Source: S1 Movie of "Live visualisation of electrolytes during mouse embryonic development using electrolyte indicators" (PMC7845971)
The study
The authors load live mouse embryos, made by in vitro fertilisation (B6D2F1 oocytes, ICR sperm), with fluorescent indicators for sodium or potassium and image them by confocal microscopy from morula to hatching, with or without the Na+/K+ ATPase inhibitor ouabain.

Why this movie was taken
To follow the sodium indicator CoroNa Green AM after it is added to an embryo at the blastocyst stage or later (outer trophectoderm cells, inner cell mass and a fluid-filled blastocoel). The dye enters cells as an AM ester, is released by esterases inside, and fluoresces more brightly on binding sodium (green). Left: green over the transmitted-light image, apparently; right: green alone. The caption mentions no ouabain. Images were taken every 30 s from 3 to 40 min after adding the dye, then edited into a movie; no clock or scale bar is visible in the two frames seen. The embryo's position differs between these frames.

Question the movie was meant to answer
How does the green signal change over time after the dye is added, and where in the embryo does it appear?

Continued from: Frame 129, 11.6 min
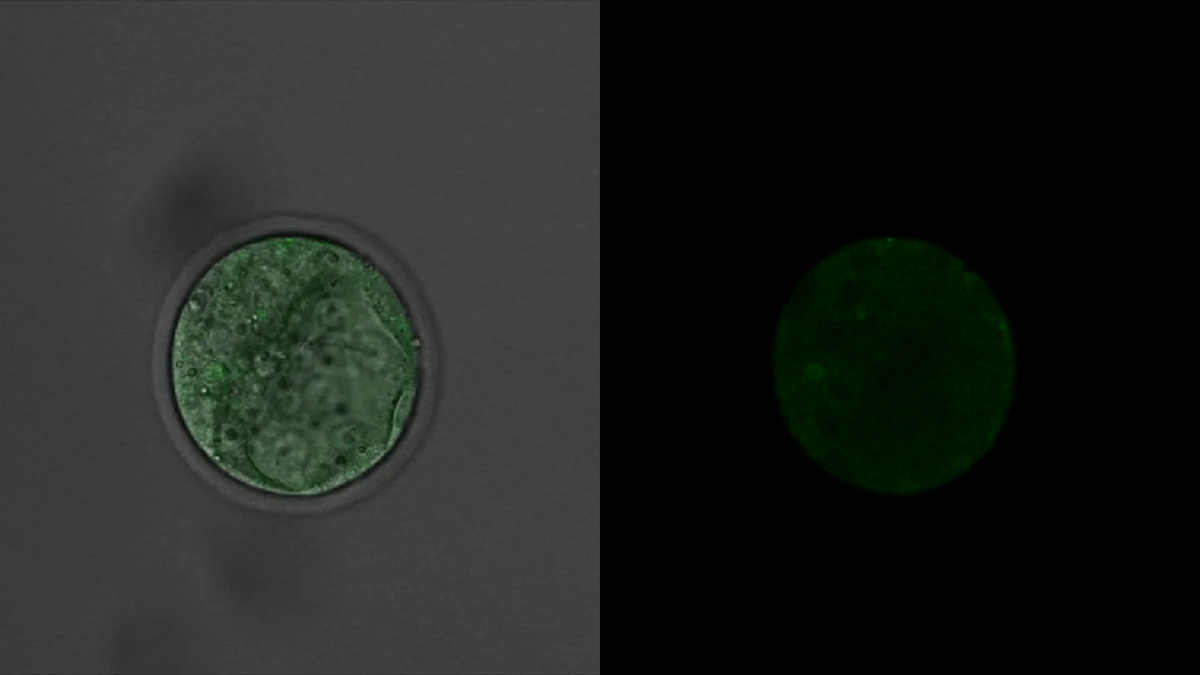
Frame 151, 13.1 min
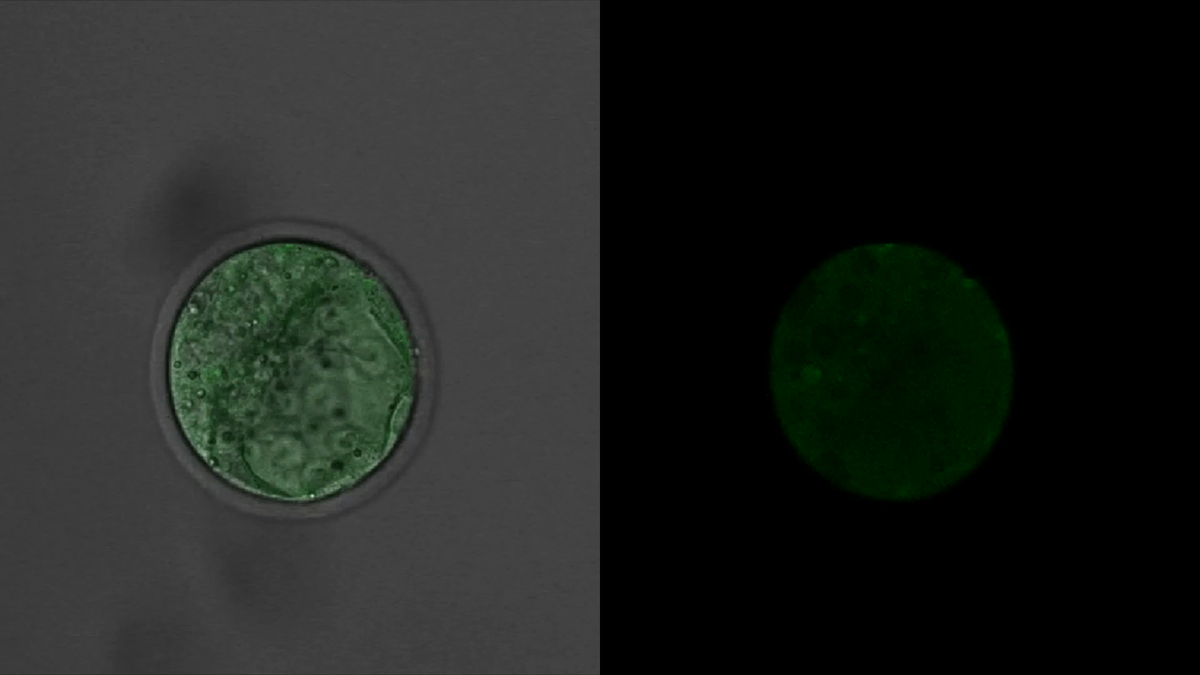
The blastocoel now matches the surrounding cells in CoroNa Green signal. Over this minute and a half it rises gradually by about a sixth while the thick cellular region gains only a few percent, so the once-dark cavity nearly merges with the cells.

The rise is diffuse and extends into the clear part of the cavity beside the mural trophectoderm. Overlying or underlying trophectoderm could hardly supply a gain several times larger than that of the cells in focus, so active dye is probably in the fluid. AM ester could be cleaved there, or cleaved dye could leave the trophectoderm; CoroNa Green is known to leak from cells (PMC12043133), and sodium-rich fluid would make even a little dye fluoresce well.

The round body persists but stands out less, and the cluster toward the cavity fades as focus shifts slightly, so neither shows a definite sodium loss. The cavity keeps its outline and the trophectoderm stays against the zona, so any dye entry occurs without visible fluid loss.

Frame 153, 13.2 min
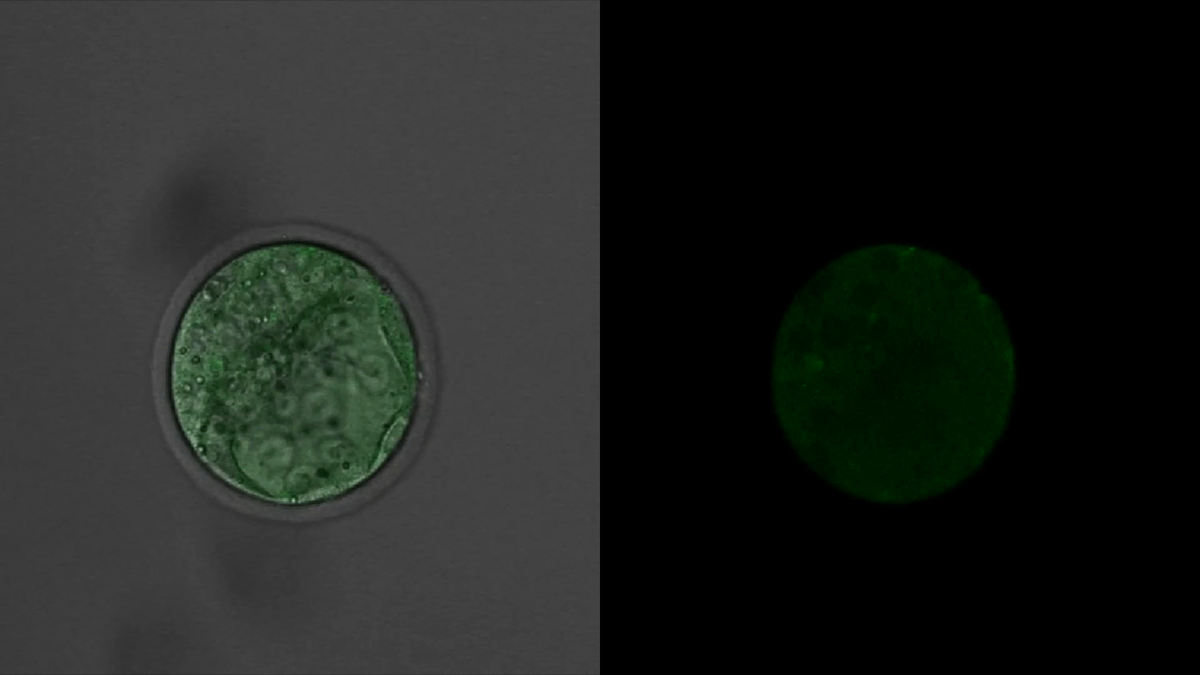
The embryo turns by about 10 degrees in the plane of view within this single step between successive images, while active CoroNa Green hardly changes. The cell border of the cavity, the mural cell bodies, the droplets and the profiles across the cavity rotate together, and a small body at the embryo's edge turns with them, so the embryo rolls as a whole rather than its cells moving past each other.

Signal in the blastocoel stays level with that of the surrounding cells, so the match reached at 13.1 min was not a momentary fluctuation. The round body on the thick side loses its crisp edge while small points between it and the cavity become a little clearer, and a bright point on the mural trophectoderm weakens. The roll and a slight focus change probably bring different dye-holding compartments into the section, rather than sodium moving between them. The cavity keeps its outline and the trophectoderm stays against the zona, with no sign of fluid loss.

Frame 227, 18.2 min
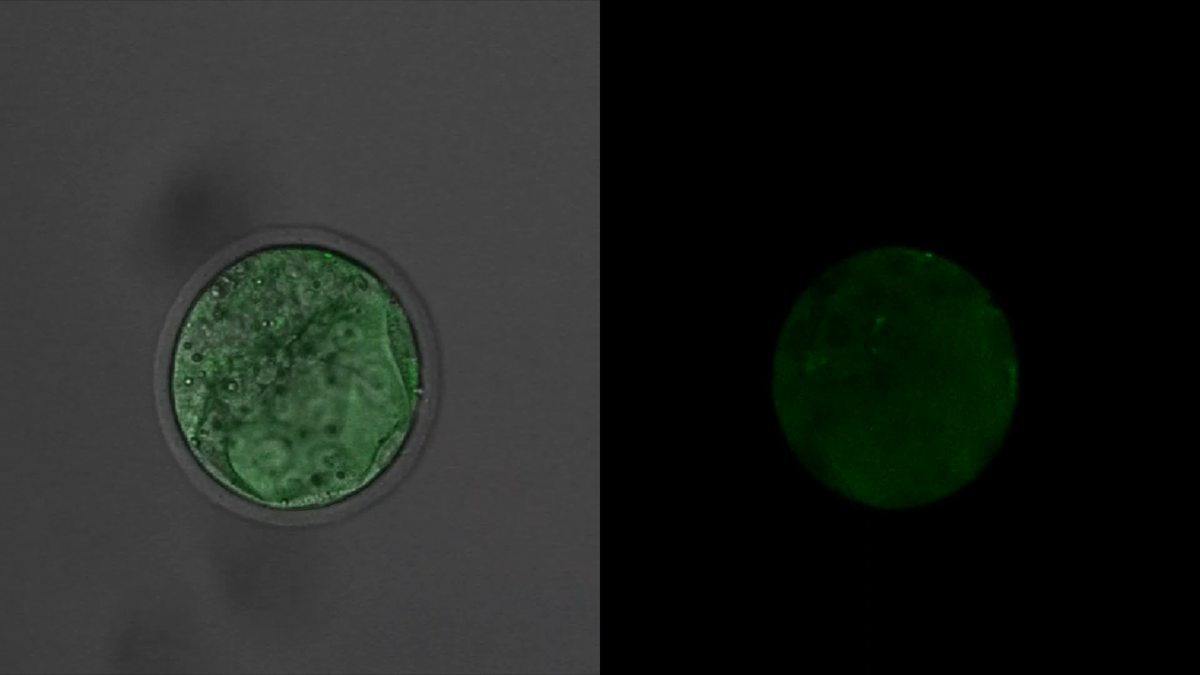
The blastocoel overtakes the cells as the main holder of active CoroNa Green signal. Over these five minutes its diffuse signal rises by about a third, while the thick cellular region stops gaining at about 15 to 16 min, stays nearly flat and keeps its rounded dark areas. A cavity that brightens while the cells do not cannot be lit mainly by overlying or underlying trophectoderm, so the dye is very probably in the fluid. Ester cleaved in the cavity, or dye released by trophectoderm, would fluoresce strongly in sodium-rich fluid while pumped-down cytosol stays dimmer; how much is dye and how much sodium cannot be separated.

A small point at the embryo's outer edge on the thick side brightens between about 14 and 17 min, probably a compartment or cell fragment collecting dye. The mural stretch is brighter again, and the round body and the cluster toward the cavity persist. The embryo turns a few degrees further early on and then holds its orientation. The lens-shaped mural cell body loses its outline near the end, probably a focus change. The cavity stays expanded, arguing against gross leakage.

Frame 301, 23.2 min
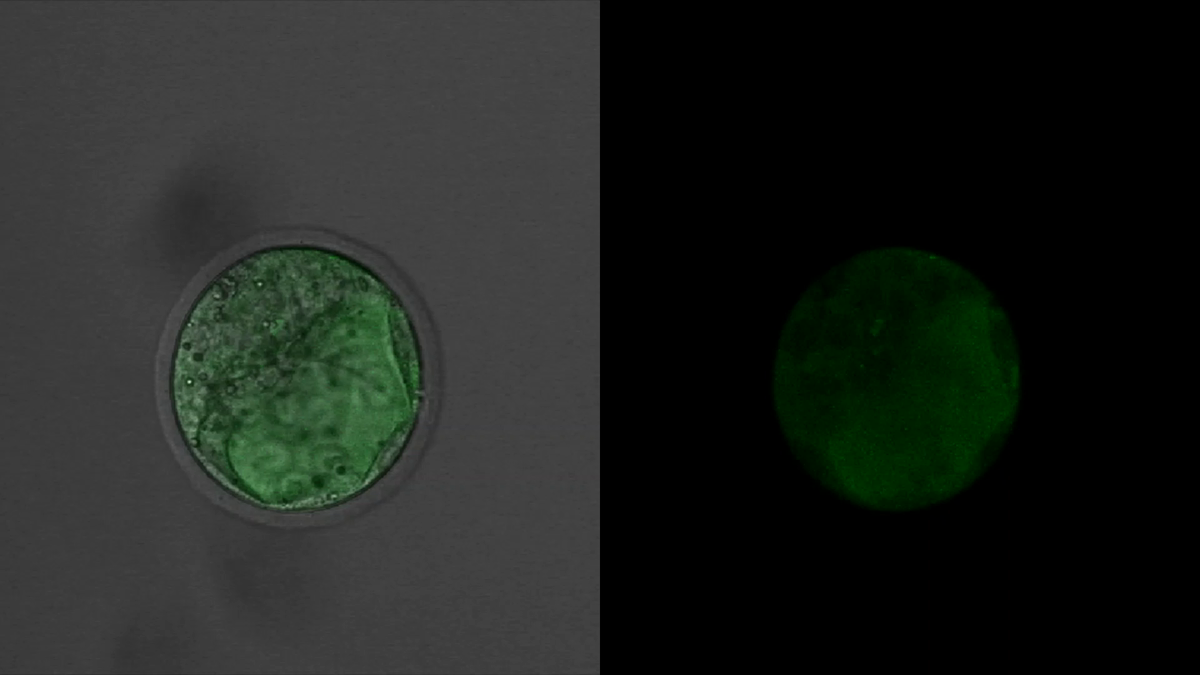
The blastocoel gains CoroNa Green signal while the cells lose it. Over these five minutes the cavity rises gradually by about a fifth and becomes nearly twice as bright as the thick cellular region, which falls by about a seventh. Active dye is therefore very probably in the fluid. Its signal now ends sharply at the inner face of the mural trophectoderm, where the lens-shaped cell body stands out as a dimmer wedge between cavity and zona; cells above or below the cavity could hardly outshine in-focus trophectoderm of the same kind.

The round body, the mural grains and the outer-edge point also fade, while the cluster toward the cavity persists. Cells may be releasing cleaved dye into the cavity; bleaching or focus could contribute to the dimming. Sodium-rich fluid would brighten that dye, whereas cytosol kept low in sodium by Na+/K+ ATPase would not. The cavity stays expanded and its signal stays bounded, so the epithelium still appears sealed.

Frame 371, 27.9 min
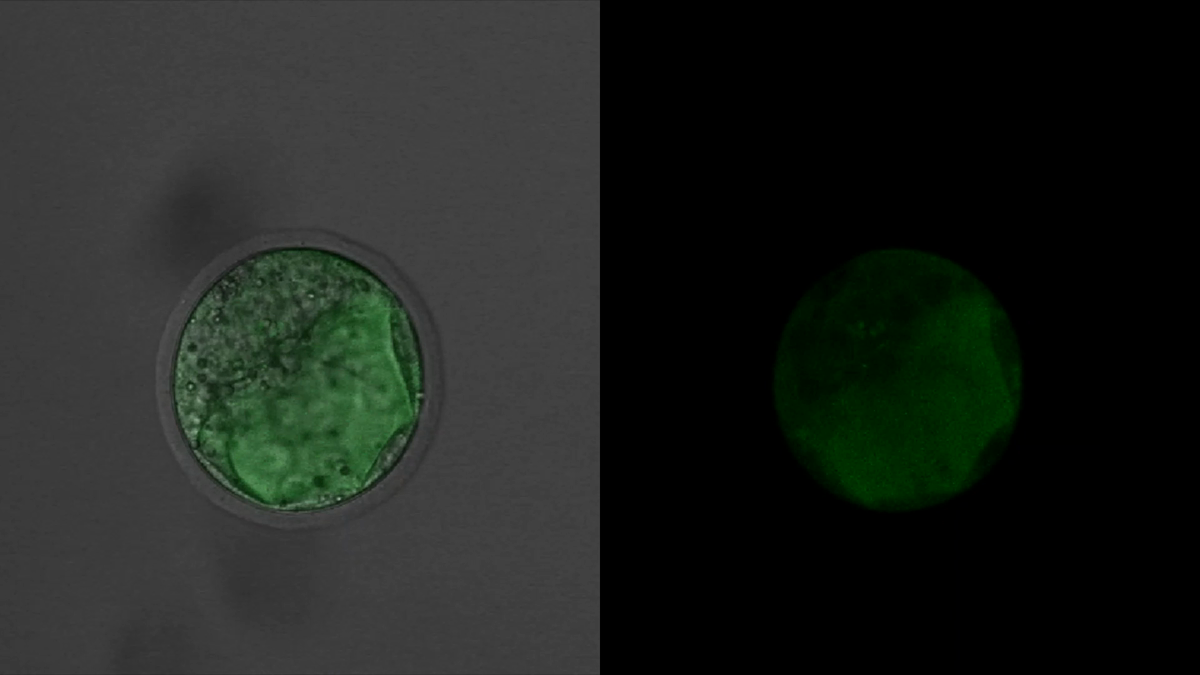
The blastocoel keeps gaining CoroNa Green signal while the cells lose it, so the contrast between the two compartments widens to more than twofold. Over these five minutes the fluid gains about a tenth, gradually and throughout, and the thick cellular region loses about a tenth; mural trophectoderm cell bodies show as darker wedges between the cavity and the zona. Whole-section bleaching would not brighten the cavity, so it cannot explain the pattern alone, though cells could still lose some signal that way.

The culture medium is presumably sodium-rich too, yet remains dark, so sodium alone does not make the cavity bright: active dye must be present there. Trophectoderm probably releases cleaved dye inward, as CoroNa Green is known to leak from cells (PMC12043133), or ester is cleaved in the fluid, and the sealed epithelium retains it. High cavity sodium would then enhance its fluorescence, but the movie does not measure that concentration.

Among the thick-side cells, a second group of bright points appears from about 26 min, next to the cluster but farther from the cavity, and becomes as bright as the cluster. It could be another set of dye-holding compartments or the edge of a fluid-filled gap entering the section. The cavity keeps its sharp mural boundary, giving no sign of leakage.

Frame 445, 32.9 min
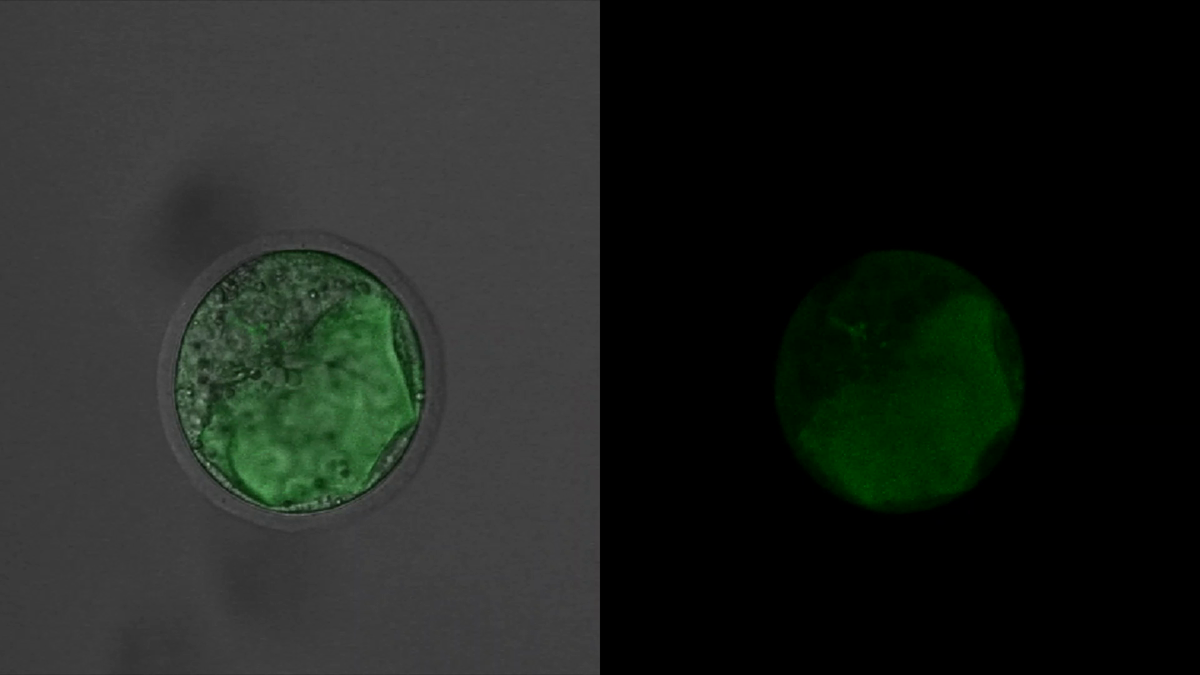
The blastocoel gains CoroNa Green signal more slowly, by less than a tenth over these five minutes, so dye build-up in the fluid is probably slowing, though bleaching could offset a continuing rise. The thick cellular region stays dim and mural trophectoderm cell bodies remain dark wedges, so the two-compartment pattern is holding.

The main change lies among the cells of the thick side. From about 28 min the newer group of points extends into a thin, bent line, which brightens and is clearest at the end, while the older cluster beside it, noted since 11.2 min, fades. The line therefore did not grow out of the older cluster, which may still have been vesicles. It passes between the rounded dark areas that are probably nuclei, so a narrow fluid-filled cleft between cells fits it better than round vesicles. In younger mouse embryos, small fluid pockets are known to form at cell contacts before they merge into the main cavity (PMC6912163). Such a cleft could hold sodium-rich fluid and released dye, but no connection to the blastocoel is visible. Rounded profiles sharpening nearby at the cavity border suggest a slow focus shift, which may have brought the line into the section.

The cavity stays expanded and its signal bounded, so the epithelium still appears sealed.

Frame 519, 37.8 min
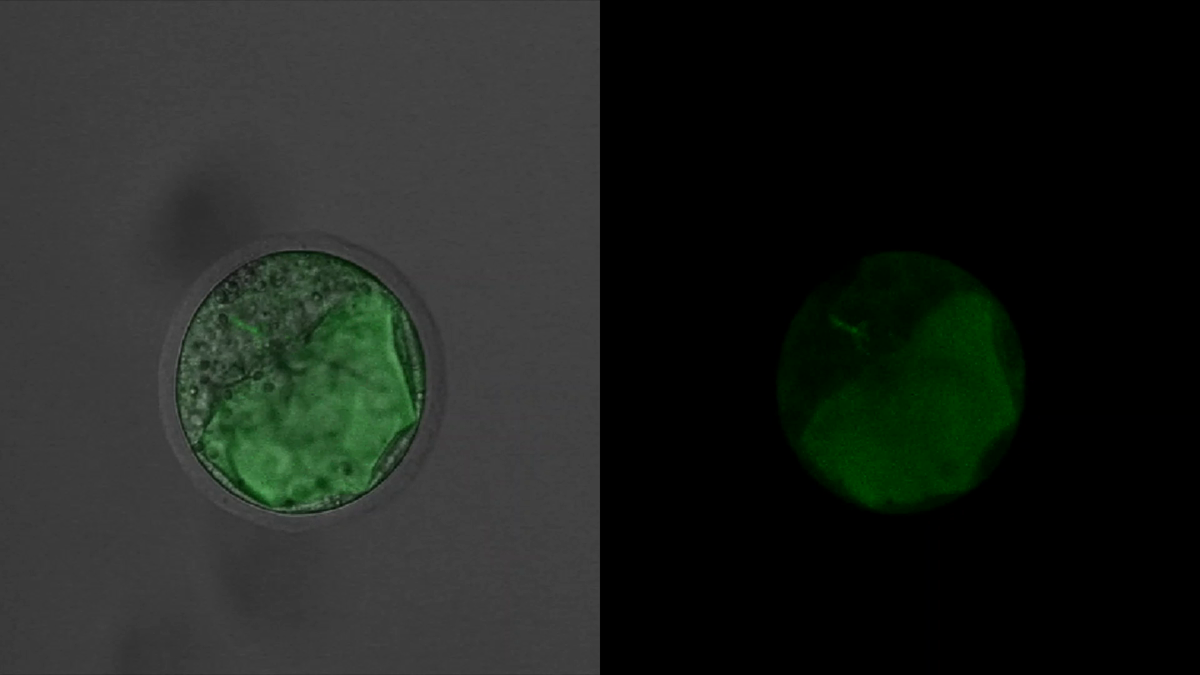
The blastocoel holds its CoroNa Green signal, with at most a small further gain over these five minutes, while the thick cellular region darkens slightly. The fluid's signal now ends in a cleaner edge against those cells, as it already did against the mural trophectoderm. Dye delivery to the cavity has probably nearly levelled off. The cells may still be losing cleaved dye or bleaching, although rounded profiles blurring at the cavity border show that a small focus shift also contributes to the sharper edge.

The thin line among the thick-side cells persists throughout and becomes more continuous and brighter, while the points at its cavity end weaken. That strengthens the reading of a narrow cleft between cells holding dye and sodium-rich fluid, rather than vesicles. No connection to the cavity is visible, so dye may have been released there by neighbouring cells.

The cavity stays expanded and the surrounding medium dark, consistent with a sealed trophectoderm retaining dye in the fluid.

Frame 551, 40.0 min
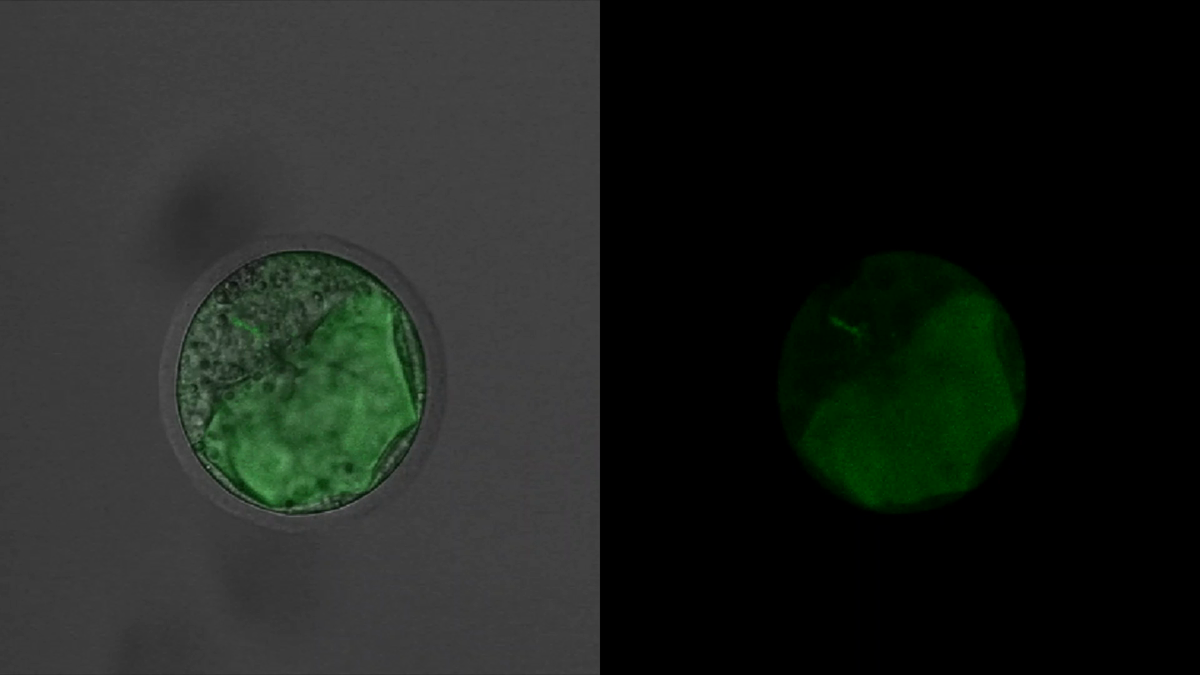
The blastocyst has settled into a near-steady distribution of active CoroNa Green. Over these last two minutes the blastocoel signal shows no clear further gain, the thick-side cells stay dim, and mural trophectoderm cell bodies remain dark wedges. This supports a levelling-off of net dye build-up in the fluid, though a slow rise offset by bleaching would look the same.

The thin line among the thick-side cells keeps its place and bend. Its faint branching points nearest the cavity fade, while droplets at the cavity border blur, so a small focus shift explains this better than dye draining from the presumed cleft.

Over the whole movie, faint signal appears first in the cells, and the blastocoel later overtakes them. Dye release into sodium-rich fluid, or ester cleavage there, with trophectoderm retaining the product, probably explains this reversal. The cavity stays expanded and the medium dark, consistent with a sealed epithelium, but brightness still cannot separate sodium from dye concentration.

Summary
The trophectoderm is known from other work to pump sodium toward the blastocoel with basolateral Na+/K+ ATPase; water follows, and tight junctions hold the fluid (PMC3162003). CoroNa Green AM enters this system from outside, and its brightness reports both released dye and sodium.

Signal appears first in the cells, in the thick region and the mural trophectoderm. The blastocoel is black at 3.0 min but lifts off black by about 4 min and then rises almost steadily until about 19 min. It gains at least as much as the cells from about 5 min, equals them near 13 min, and is nearly twice as bright by 23 min. The cells peak at about 15 to 16 min and then lose about a third of their signal, mural cell bodies become dark wedges, and the cavity's rise slows, nearly levelling off after about 36 min. A thin bright line among the thick-side cells appears at about 28 min and persists.

Active dye probably collects in sodium-rich fluid behind a sealed epithelium. The medium stays dark and the blastocoel never collapses.

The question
The movie answers where and when clearly, but only partly explains why. Cells are barely detectable at 3.0 min with a black blastocoel. At 5.0 min the cavity has about a third of the cells' signal, at 11.6 min about nine tenths, at 23.2 min nearly twice, and at 40.0 min three times. The shift from cells to cavity is thus one continuous process, under way within the first few minutes. Out-of-focus light from trophectoderm cannot explain it, because the cavity gains more than the cells and later rises while they fall. One indicator's brightness cannot separate sodium from dye amount, so this is not a measurement of rising blastocoel sodium. A large excess of dye in the cavity is not required either, since the same dye fluoresces more in high sodium.

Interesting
Cells dim while the cavity brightens from about 16 min. Trophectoderm may release cleaved dye inward: later work from the same facility says that CoroNa Green is prone to leak from cells and that single-wavelength indicators are actively expelled by multidrug-resistance proteins (PMC12043133). The pattern is clear, but the mechanism is uncertain because bleaching, focus or falling cytosolic sodium could also dim cells. In the study's potassium-indicator movie, another, hatching embryo has a blastocoel that stays almost black while its trophectoderm becomes very bright. Bright trophectoderm therefore need not light the cavity, but low potassium in the fluid or better dye retention could both explain that darkness. Calcein AM, which is not a sodium indicator, with and without transporter inhibitors would test export.

The bright line, about a seventh of the embryo's diameter long, could be a narrow intercellular cleft holding dye and sodium-rich fluid, perhaps a small lumen. It arises beside the older cluster of points, which fades, so a slow focus drift may have revealed it. I am moderately sure of its persistence, less of its identity; elongated organelles or debris remain possible. Membrane labelling with z-stacks would place it, and dextran injected into the blastocoel would test connection.

The blastocoel's section is about 35% of the embryo's at 3.0 min and about 50% at 39 min, although the embryo's outer diameter hardly changes. This could be expansion that compresses cells, but a different optical section is at least as likely, because the focus drifts and the embryo rolls about 25 degrees in the plane of view before 16 min. Time-lapse volumes, with and without ouabain, would decide.

